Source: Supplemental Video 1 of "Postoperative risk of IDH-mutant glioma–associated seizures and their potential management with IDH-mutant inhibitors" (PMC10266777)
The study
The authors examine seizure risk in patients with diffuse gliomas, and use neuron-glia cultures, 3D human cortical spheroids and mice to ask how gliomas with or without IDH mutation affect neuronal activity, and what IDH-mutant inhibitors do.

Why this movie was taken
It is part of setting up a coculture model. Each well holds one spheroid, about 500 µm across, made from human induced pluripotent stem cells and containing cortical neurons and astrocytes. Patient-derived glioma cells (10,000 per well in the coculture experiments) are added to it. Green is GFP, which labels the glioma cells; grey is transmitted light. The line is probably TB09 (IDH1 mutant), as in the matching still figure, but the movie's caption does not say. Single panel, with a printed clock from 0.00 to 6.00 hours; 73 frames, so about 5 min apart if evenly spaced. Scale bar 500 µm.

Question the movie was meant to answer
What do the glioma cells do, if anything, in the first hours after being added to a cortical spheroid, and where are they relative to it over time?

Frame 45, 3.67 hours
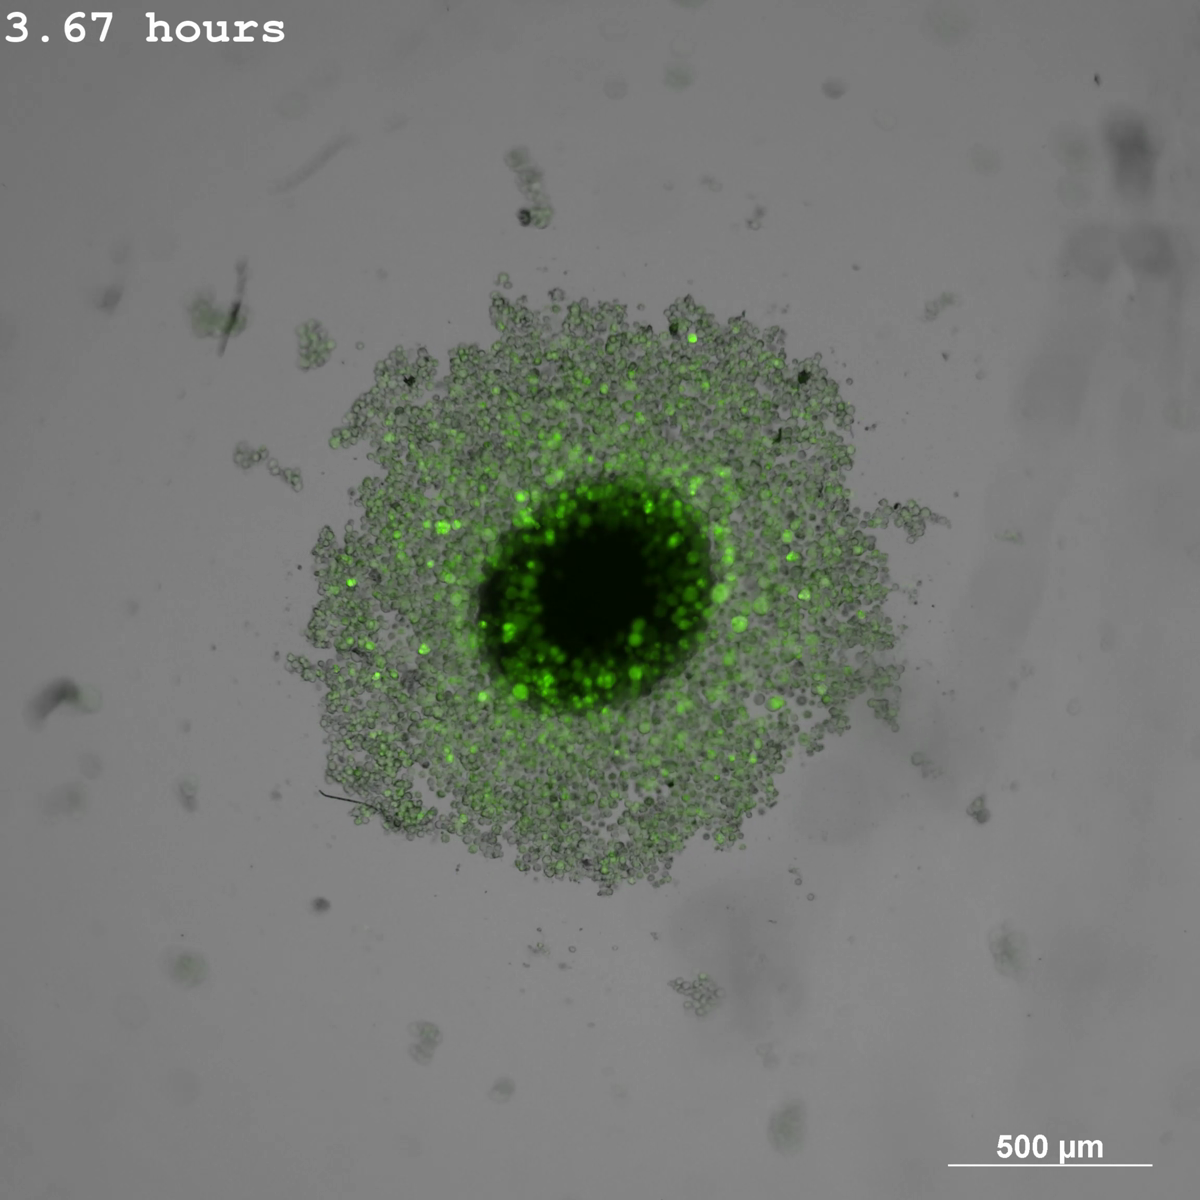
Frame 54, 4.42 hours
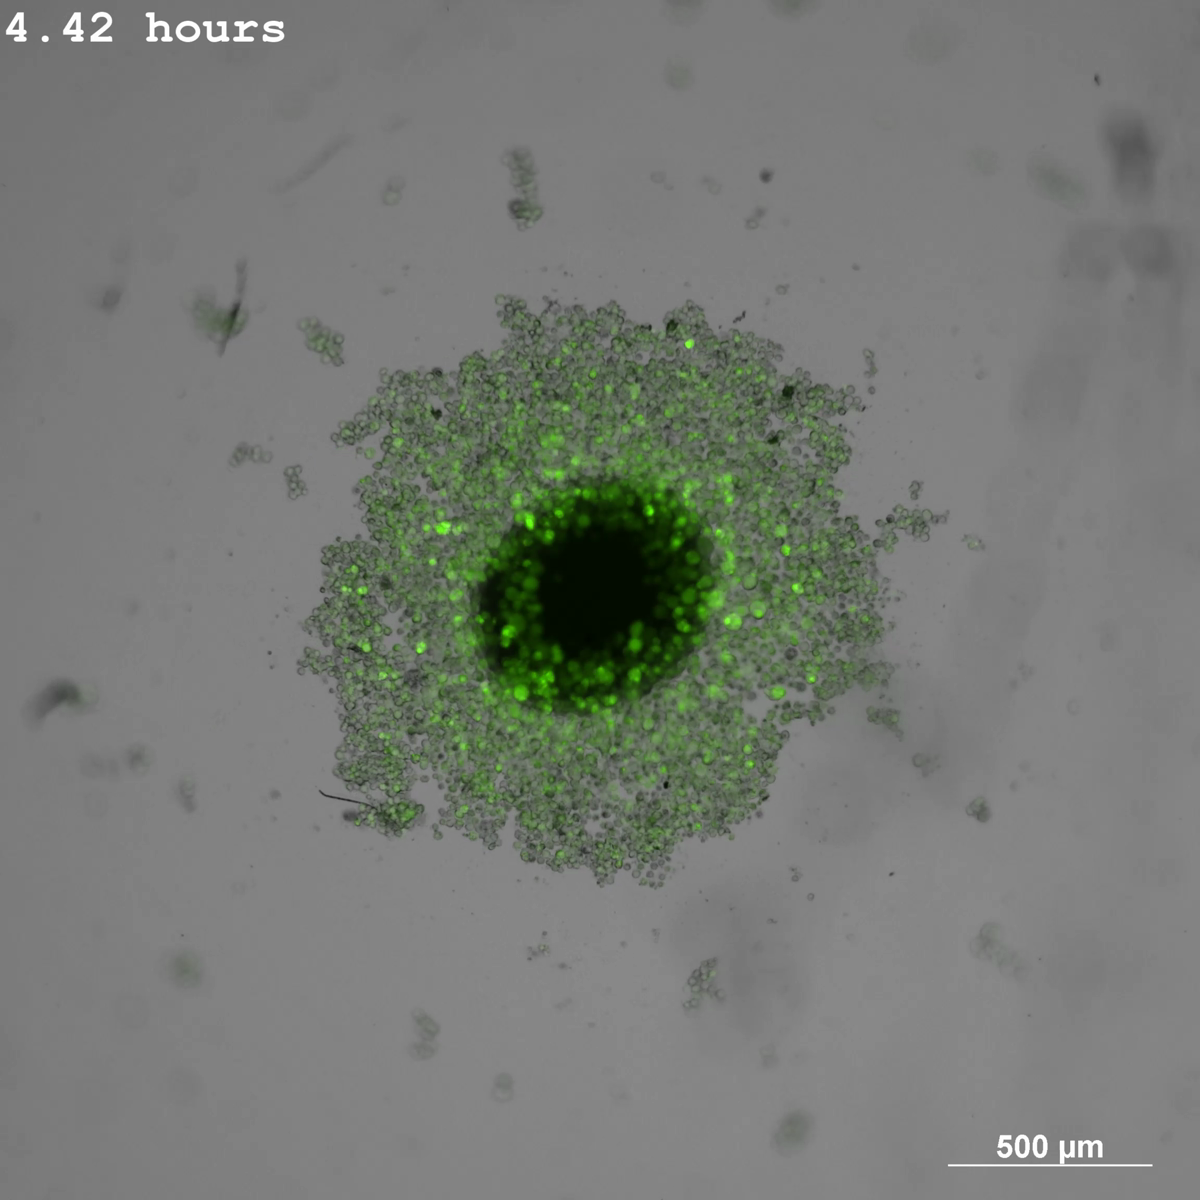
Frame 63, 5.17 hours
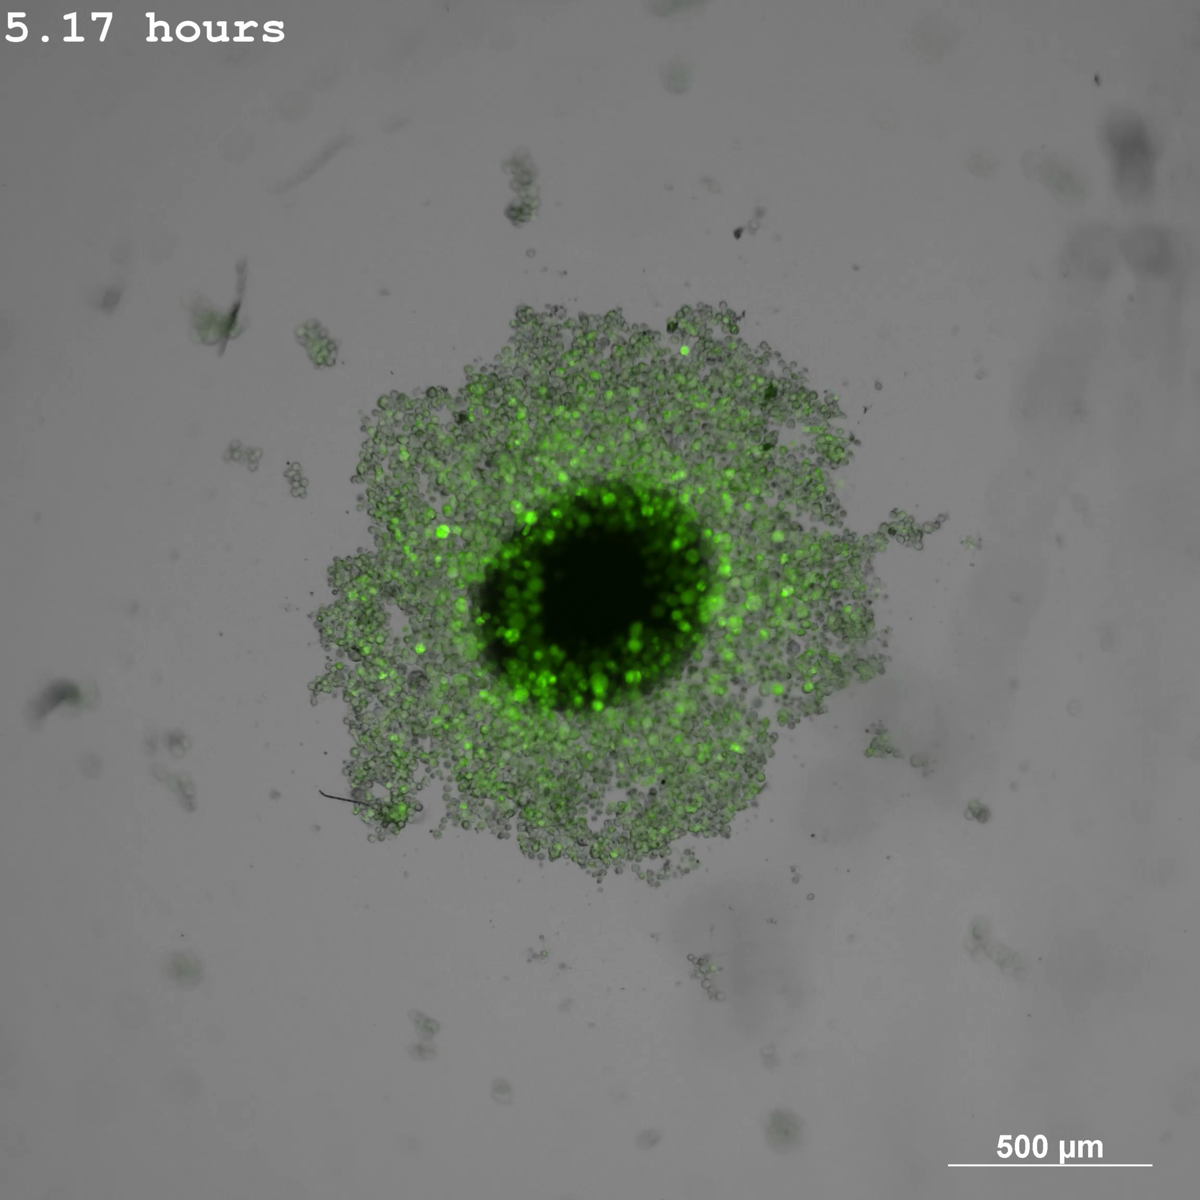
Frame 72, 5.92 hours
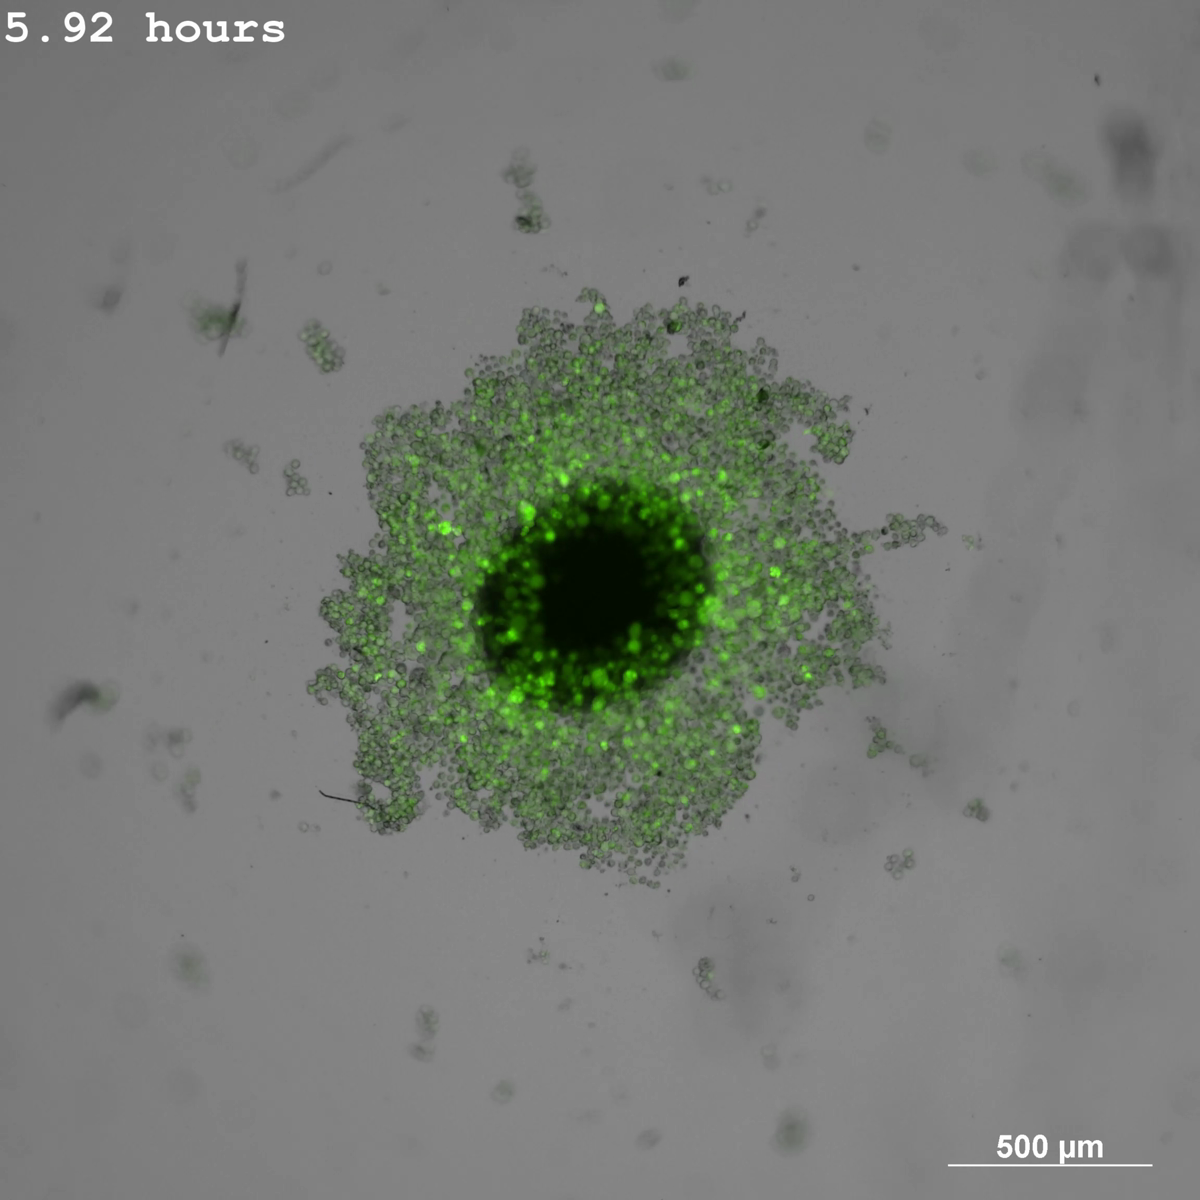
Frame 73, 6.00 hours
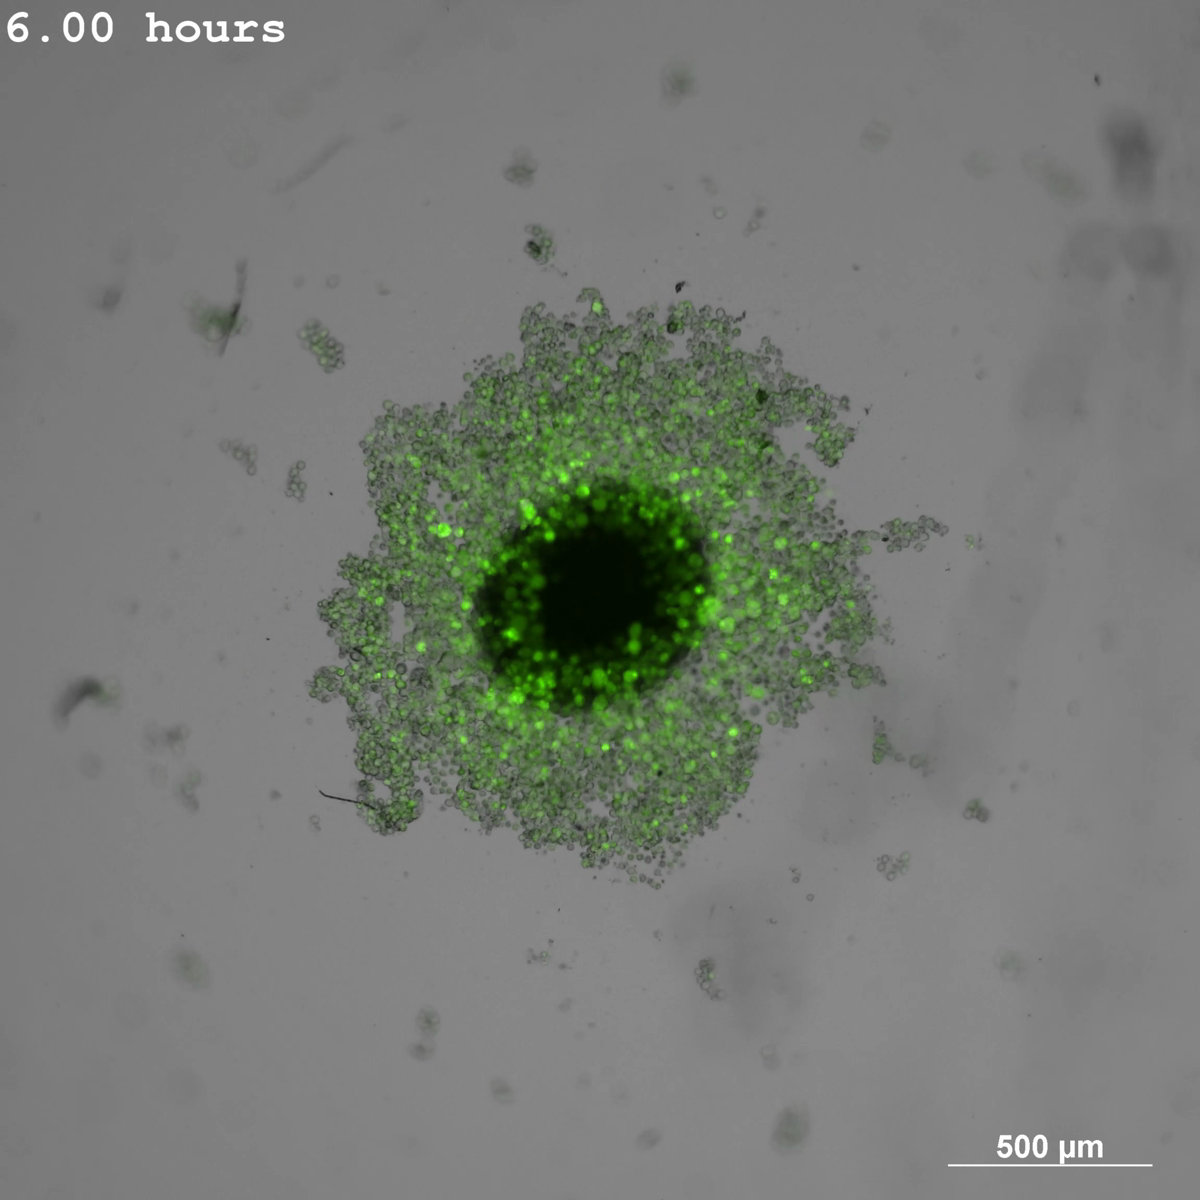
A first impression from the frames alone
A free inert particle keeps gliding inward after the glioma sheet has almost stopped, so the inward drive may persist while the cells hold. Seen: a small dark particle outside the sheet moves inward steadily from about 4.4 to 6.0 hours, roughly 300-400 µm by coarse contact-sheet estimate. Over the same time the sheet barely narrows and several outlying cell aggregates keep their positions. Established: on a bowl-shaped floor the slope grows roughly with distance from the lowest point, so settling alone gives the same proportional shrinkage seen in the first hours. Inference: relative to its distance from the spheroid, the particle moves in at least as fast as the sheet did at the start. If so, the sheet does not stop because the drive runs out. The cells stop because they pack, hold to one another or grip the floor. The slowing would then report growing cell resistance, not the end of contraction.

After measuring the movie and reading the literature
Free particles keep sliding inward as sheet slows
Around a brain-tissue ball in a round-bottomed well, loose specks and stray cells keep being carried inward for six hours with only modest slowing, while the crowd of tumour cells around the ball slows by about half and its upper edge stops.

When glioma cells are added to a cortical spheroid in this movie they form a broad sheet that narrows over six hours. The first reader saw a dark particle outside the sheet still gliding in late, and proposed that the inward drive persists while the cells hold.

No decisive test can be run here: there is one well, and no fixed cells, beads or floor profile. The other two movies are an EEG and a mouse recording.

The particle is real and is not drift. It moves from 1534 to 787 µm from the spheroid centre over frames 40-73, at about a quarter of its distance per hour. Beside it the sheet's upper flank stops, though the lower-right flank still creeps in.

One particle is weak, but many other small objects stream in from all sides: 113 of 117 moving tracks go inward. Their rate is not constant. It falls by about a fifth between 1 and 5 h after adjusting for size and radius (ratio 0.79, interval 0.68-0.90). The sheet's fractional rate falls by about half over the movie's thirds. So weakening of the drive could explain roughly a third of the slowing, and something else the rest. My first analysis suggested no weakening; that came from a tracker that discarded fast early objects.

One marked cell gives a direct picture: at about 5.4 h it crosses some 260 µm in one frame, meets the margin, and then stays for 30 minutes. That is one of one, with its identity across the jump inferred. A floor-bound cell pair also stays as the particle passes. Against this, fast objects become rare late: 47, 30, 8 tracks by thirds, and larger slow objects had lower rates late.

Two parts of the reading remain unproved. The sheet was already eight to nine times slower than specks in its first hour, so resistance was high from the start; growth is plausible only. And the particle is not a clean gravity gauge: speck paths meet some 370 µm from the spheroid centre, and the particle aims to that side. A slow flow or an off-centre low point would both fit.

The paper describes these hours as infiltration and reports no transport analysis in what I read. Its S12 shows loose gathering without a spheroid and close aggregation with one. Drift on concave floors is known. The result is mainly a caution: early inward movement in such wells is not by itself evidence of invasion.

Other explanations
1. Slow flow rather than slope moves the specks, perhaps the particle too (about 50%). For: speck paths meet at (458,663), 334 µm left and 168 µm below the spheroid centre; the particle's line also misses the spheroid by about 270 µm on that side. Against: with the wide search, larger specks move somewhat faster (0.43 to 0.54/h by size third, rho 0.33), as settling would give, though the size effect vanishes once time and radius are included. The well's low point may be off-centre.
2. The drive runs down and alone slows the sheet (about 15%). For: tracer rate falls 21%. Against: the sheet's falls about twice as much or more, and its upper flank stops while specks continue.
3. Attraction or crawling toward the spheroid explains the free movers (under 5%). Against: non-fluorescent specks move too, and 1.8-3 mm/h is too fast for crawling (established knowledge).
4. The dark particle is much denser than cells: not testable; it is slower than most specks and cells.
5. Stage drift: excluded.

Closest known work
All opened at searched passages only, not read whole.
PMC10419262, nearest: second-batch tumour cells on concave agarose wells form satellites; some drift to a parental spheroid and fuse, others stay apart; well-bottom shape matters. Same: inward drift and held satellites on a concave floor. Different: hours to days, no inert tracers, no comparison with a surrounding sheet.
PMC6023212: used flat microwells so that gravity would not move cells sideways, as in concave ones. Different: no co-culture or tracers.
PMC5003351: simulations need gravity to place aggregates at the well centre. Different: no speeds.
PMC12789424: GBM cells migrate along axons toward iPSC neural spheroids. Different: active crawling.
PMC9505614: concave-well review; nothing specific found.
What is left as new: only the side-by-side rates of free tracers and glioma sheet in one well.

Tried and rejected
Near-constant drive, claimed in my first version: rejected after widening the linker. No size dependence: also not robust (rho 0.09 against contrast; 0.33 against size; none after adjustment; -0.68 with the tightest search, n = 27). Separate targets for specks and fast objects: (458,663) versus (495,629), under two combined errors per axis, not claimed; both sets were preselected as roughly inward. Template and pairwise counts had large outward backgrounds, and in the last third do not give a clean cell speed. First tracker crashed; tracks of two other dark particles became unreliable at contact. Searches on flow and gravity gave nothing closer than the papers listed.

